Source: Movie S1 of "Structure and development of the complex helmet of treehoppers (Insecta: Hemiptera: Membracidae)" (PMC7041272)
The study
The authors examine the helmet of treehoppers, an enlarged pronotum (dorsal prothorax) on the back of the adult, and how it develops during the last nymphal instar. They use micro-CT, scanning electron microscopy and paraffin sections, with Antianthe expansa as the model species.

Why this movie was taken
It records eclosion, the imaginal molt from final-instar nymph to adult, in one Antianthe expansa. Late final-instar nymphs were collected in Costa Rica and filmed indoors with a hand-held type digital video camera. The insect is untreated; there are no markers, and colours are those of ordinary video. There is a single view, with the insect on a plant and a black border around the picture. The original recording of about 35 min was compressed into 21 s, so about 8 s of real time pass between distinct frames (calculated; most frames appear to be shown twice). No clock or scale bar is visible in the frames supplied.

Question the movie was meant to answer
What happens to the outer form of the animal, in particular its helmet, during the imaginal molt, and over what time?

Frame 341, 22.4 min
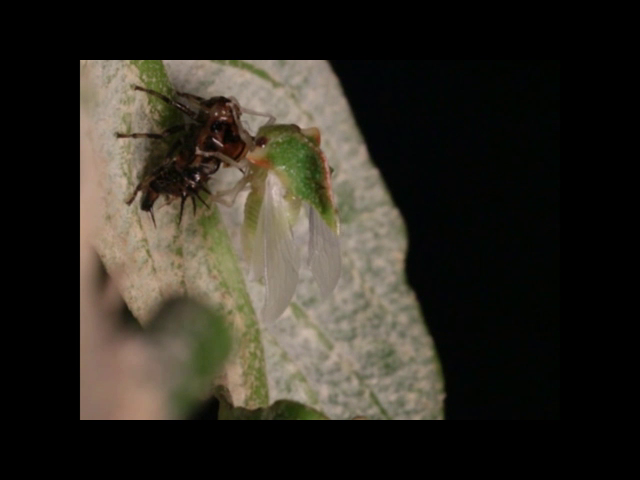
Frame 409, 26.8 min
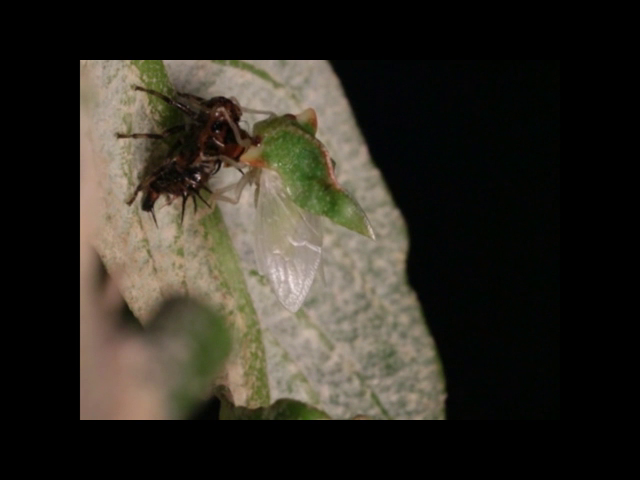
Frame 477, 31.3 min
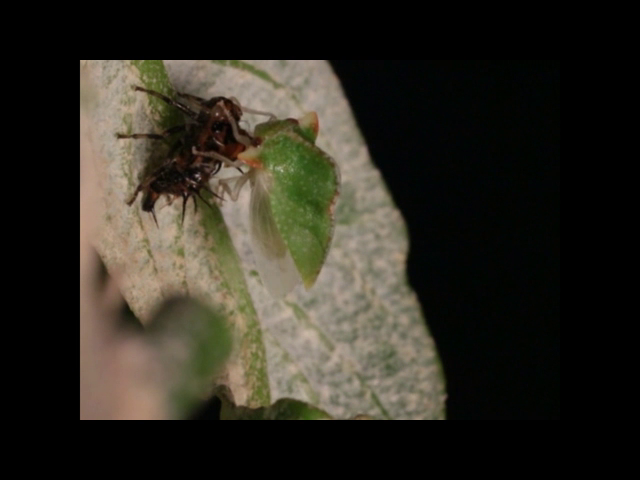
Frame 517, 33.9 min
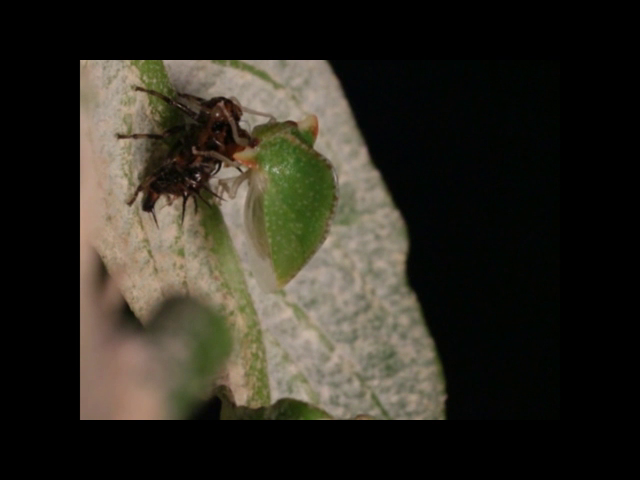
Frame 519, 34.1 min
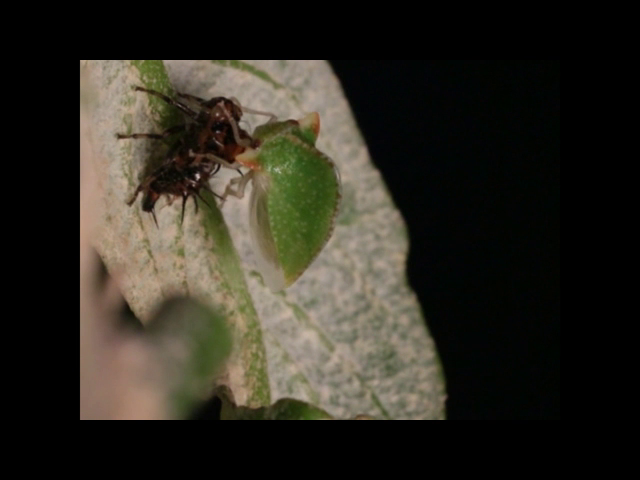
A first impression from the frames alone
The posterior process lifts clear while the wings gather, then closes down over them. At 20-22 min the wings lie on both sides of the helmet tip. From about 23 to 27 min the process becomes a raised spike, and the far wing goes edge-on and disappears behind the near one. From about 28 to 33 min the wings draw in and the process swings down over them. The frames show this order. That the lift is a clearance step, which keeps the soft wings from being trapped outside or creased by the helmet, is my inference. The alternative is that the lift is only a by-product of the lower wall or tip filling before the upper wall, with no function for the wings. The background describes an enlarged pronotum but no reversal of movement during unfolding.

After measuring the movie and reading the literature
Treehopper helmet tip lifts, then closes over wings
As a newly emerged treehopper unfolds, the rear spike of its back shield first stands away from the body, the soft wings gather, and then the spike bends down over them; four of five filmed species close the spike last, but whether this protects the wings is untested.

What is not known comes first. No movie tests whether the lift helps the wings; that needs wing removal and several animals filmed from two sides. Each species here is one animal.

A treehopper's helmet is a two-layered outgrowth of the front thorax that unfolds together with the wings. In Antianthe it ends as a roof, so the wings must finish beneath it. The reported sequence is real: the tip stands 15 degrees from vertical at 18 min, about 50 at 26 min and 8-10 at the end, with a still camera. Its timing needs correction. Relative to the head, most opening occurs before 22 min; the later visible rise is largely matched by a turn of the head line. The crest does bend upward at a kink, from -13+/-11 to +13+/-7 degrees, before bending down to about -55. The closing is a true change in the helmet, since the head line is fixed while the tip falls. The far wing moves in at about 23-26 min; the spike closes at 27-33 min.

The best physical account is uneven unfolding. The crest is the last part to open, at the kink, and lengthens as the spike bends down; the lower/crest ratio falls from about 1.04 to 0.70. For the lift the case is weaker: the lower margin leads early, but between 21.8 and 26.1 min both edges grow alike. Lengths are projected and hand-placed, and hemolymph order is inference.

Other species support an order, not a function. In 4 of 5 movies the process closes after the wings gather. Cladonota's process points outward, the wings gather, then it uncurls. In Poppea the wing flips clear and the process swings down, without a lift. Umbonia curls outward and then straightens, but its wings have mostly gathered before the curl, which counts against clearance. Bocydium's process is in place before the wings fold. Wings that simply finish sooner would give the same common order.

The source prints the raised spike in Fig. 4h without comment, and its Figs 5-7 treat folding and hydraulic extension. Work on beetle horns shows that regional unfolding changes an outgrowth's angle, so the principle is known. What I did not find in print is the reversal and its order against the wings. It is a modest, testable finding: an unchanged lift after wing removal would point to an unfolding order that needs no wings.

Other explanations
1) Clearance step serving the wings (about 15%). For: in Antianthe the head-relative lift precedes gathering; Cladonota's process points outward (335 on) before the wings close (361-455). Against: in Umbonia the wings have mostly gathered by frame 725 with the tip still pointing down, and the tip hooks outward only at 735-855; in Bocydium the process is swung in by 501-509 and the wings fold at 609-613; in Poppea no lift is seen and the wing itself flips clear between frames 847 and 853.
2) Wings close first because they finish sooner, and the helmet simply finishes later, without coupling (about 50% as the reason for the shared order; compatible with the main explanation). Cannot be separated without manipulation.
3) Head or body turn: explains much of the apparent 22-26 min rise, not the descent. About 5% for the whole sequence.
4) Wings push the process: no contact lifting it is visible at 373-421. Under 5%.
5) Muscular movement of a hinged helmet: no dorsal jointed appendage (PMC3260216). Under 5%.
6) Camera or splice: excluded for these frames. Under 1%.

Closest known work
PMC7041272 (source, opened): nearest. Same animal, stills including the spike, furrow and hemolymph extension. Left as new: the reversal, the late crest, the order against the wings and its comparison among five species.
PMC7806817 (opened, passages): beetle horn; unfolding of the base changes horn angle. Same principle; differs in animal, in no wings and, in the passages read, no reversal.
PMC10113369 (opened, passages): cicada wings expanded at 40 min, folded over the abdomen at 50; no helmet.
PMC3260216 (opened, passages): helmet has no joint; no eclosion movement.
PMC9174728 (opened, passages): folded pronotum expands at ecdysis; no movement described.
PMC5655322: seen in search only. Stegmann 1998, cited by the source, could not be opened.

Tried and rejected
Green segmentation missed the pale tip, used only as a rough check. My first reading that Umbonia curls outward while the wings come together was corrected after a wider view: most gathering precedes the curl. My first reading that the lower margin leads throughout the lift was narrowed: growth is about equal from 21.8 to 26.1 min. Wing position was judged by eye, not tracked. Upper and lower lengths were not measured in other species because the animals turn. Searches cover open-access titles and abstracts only.

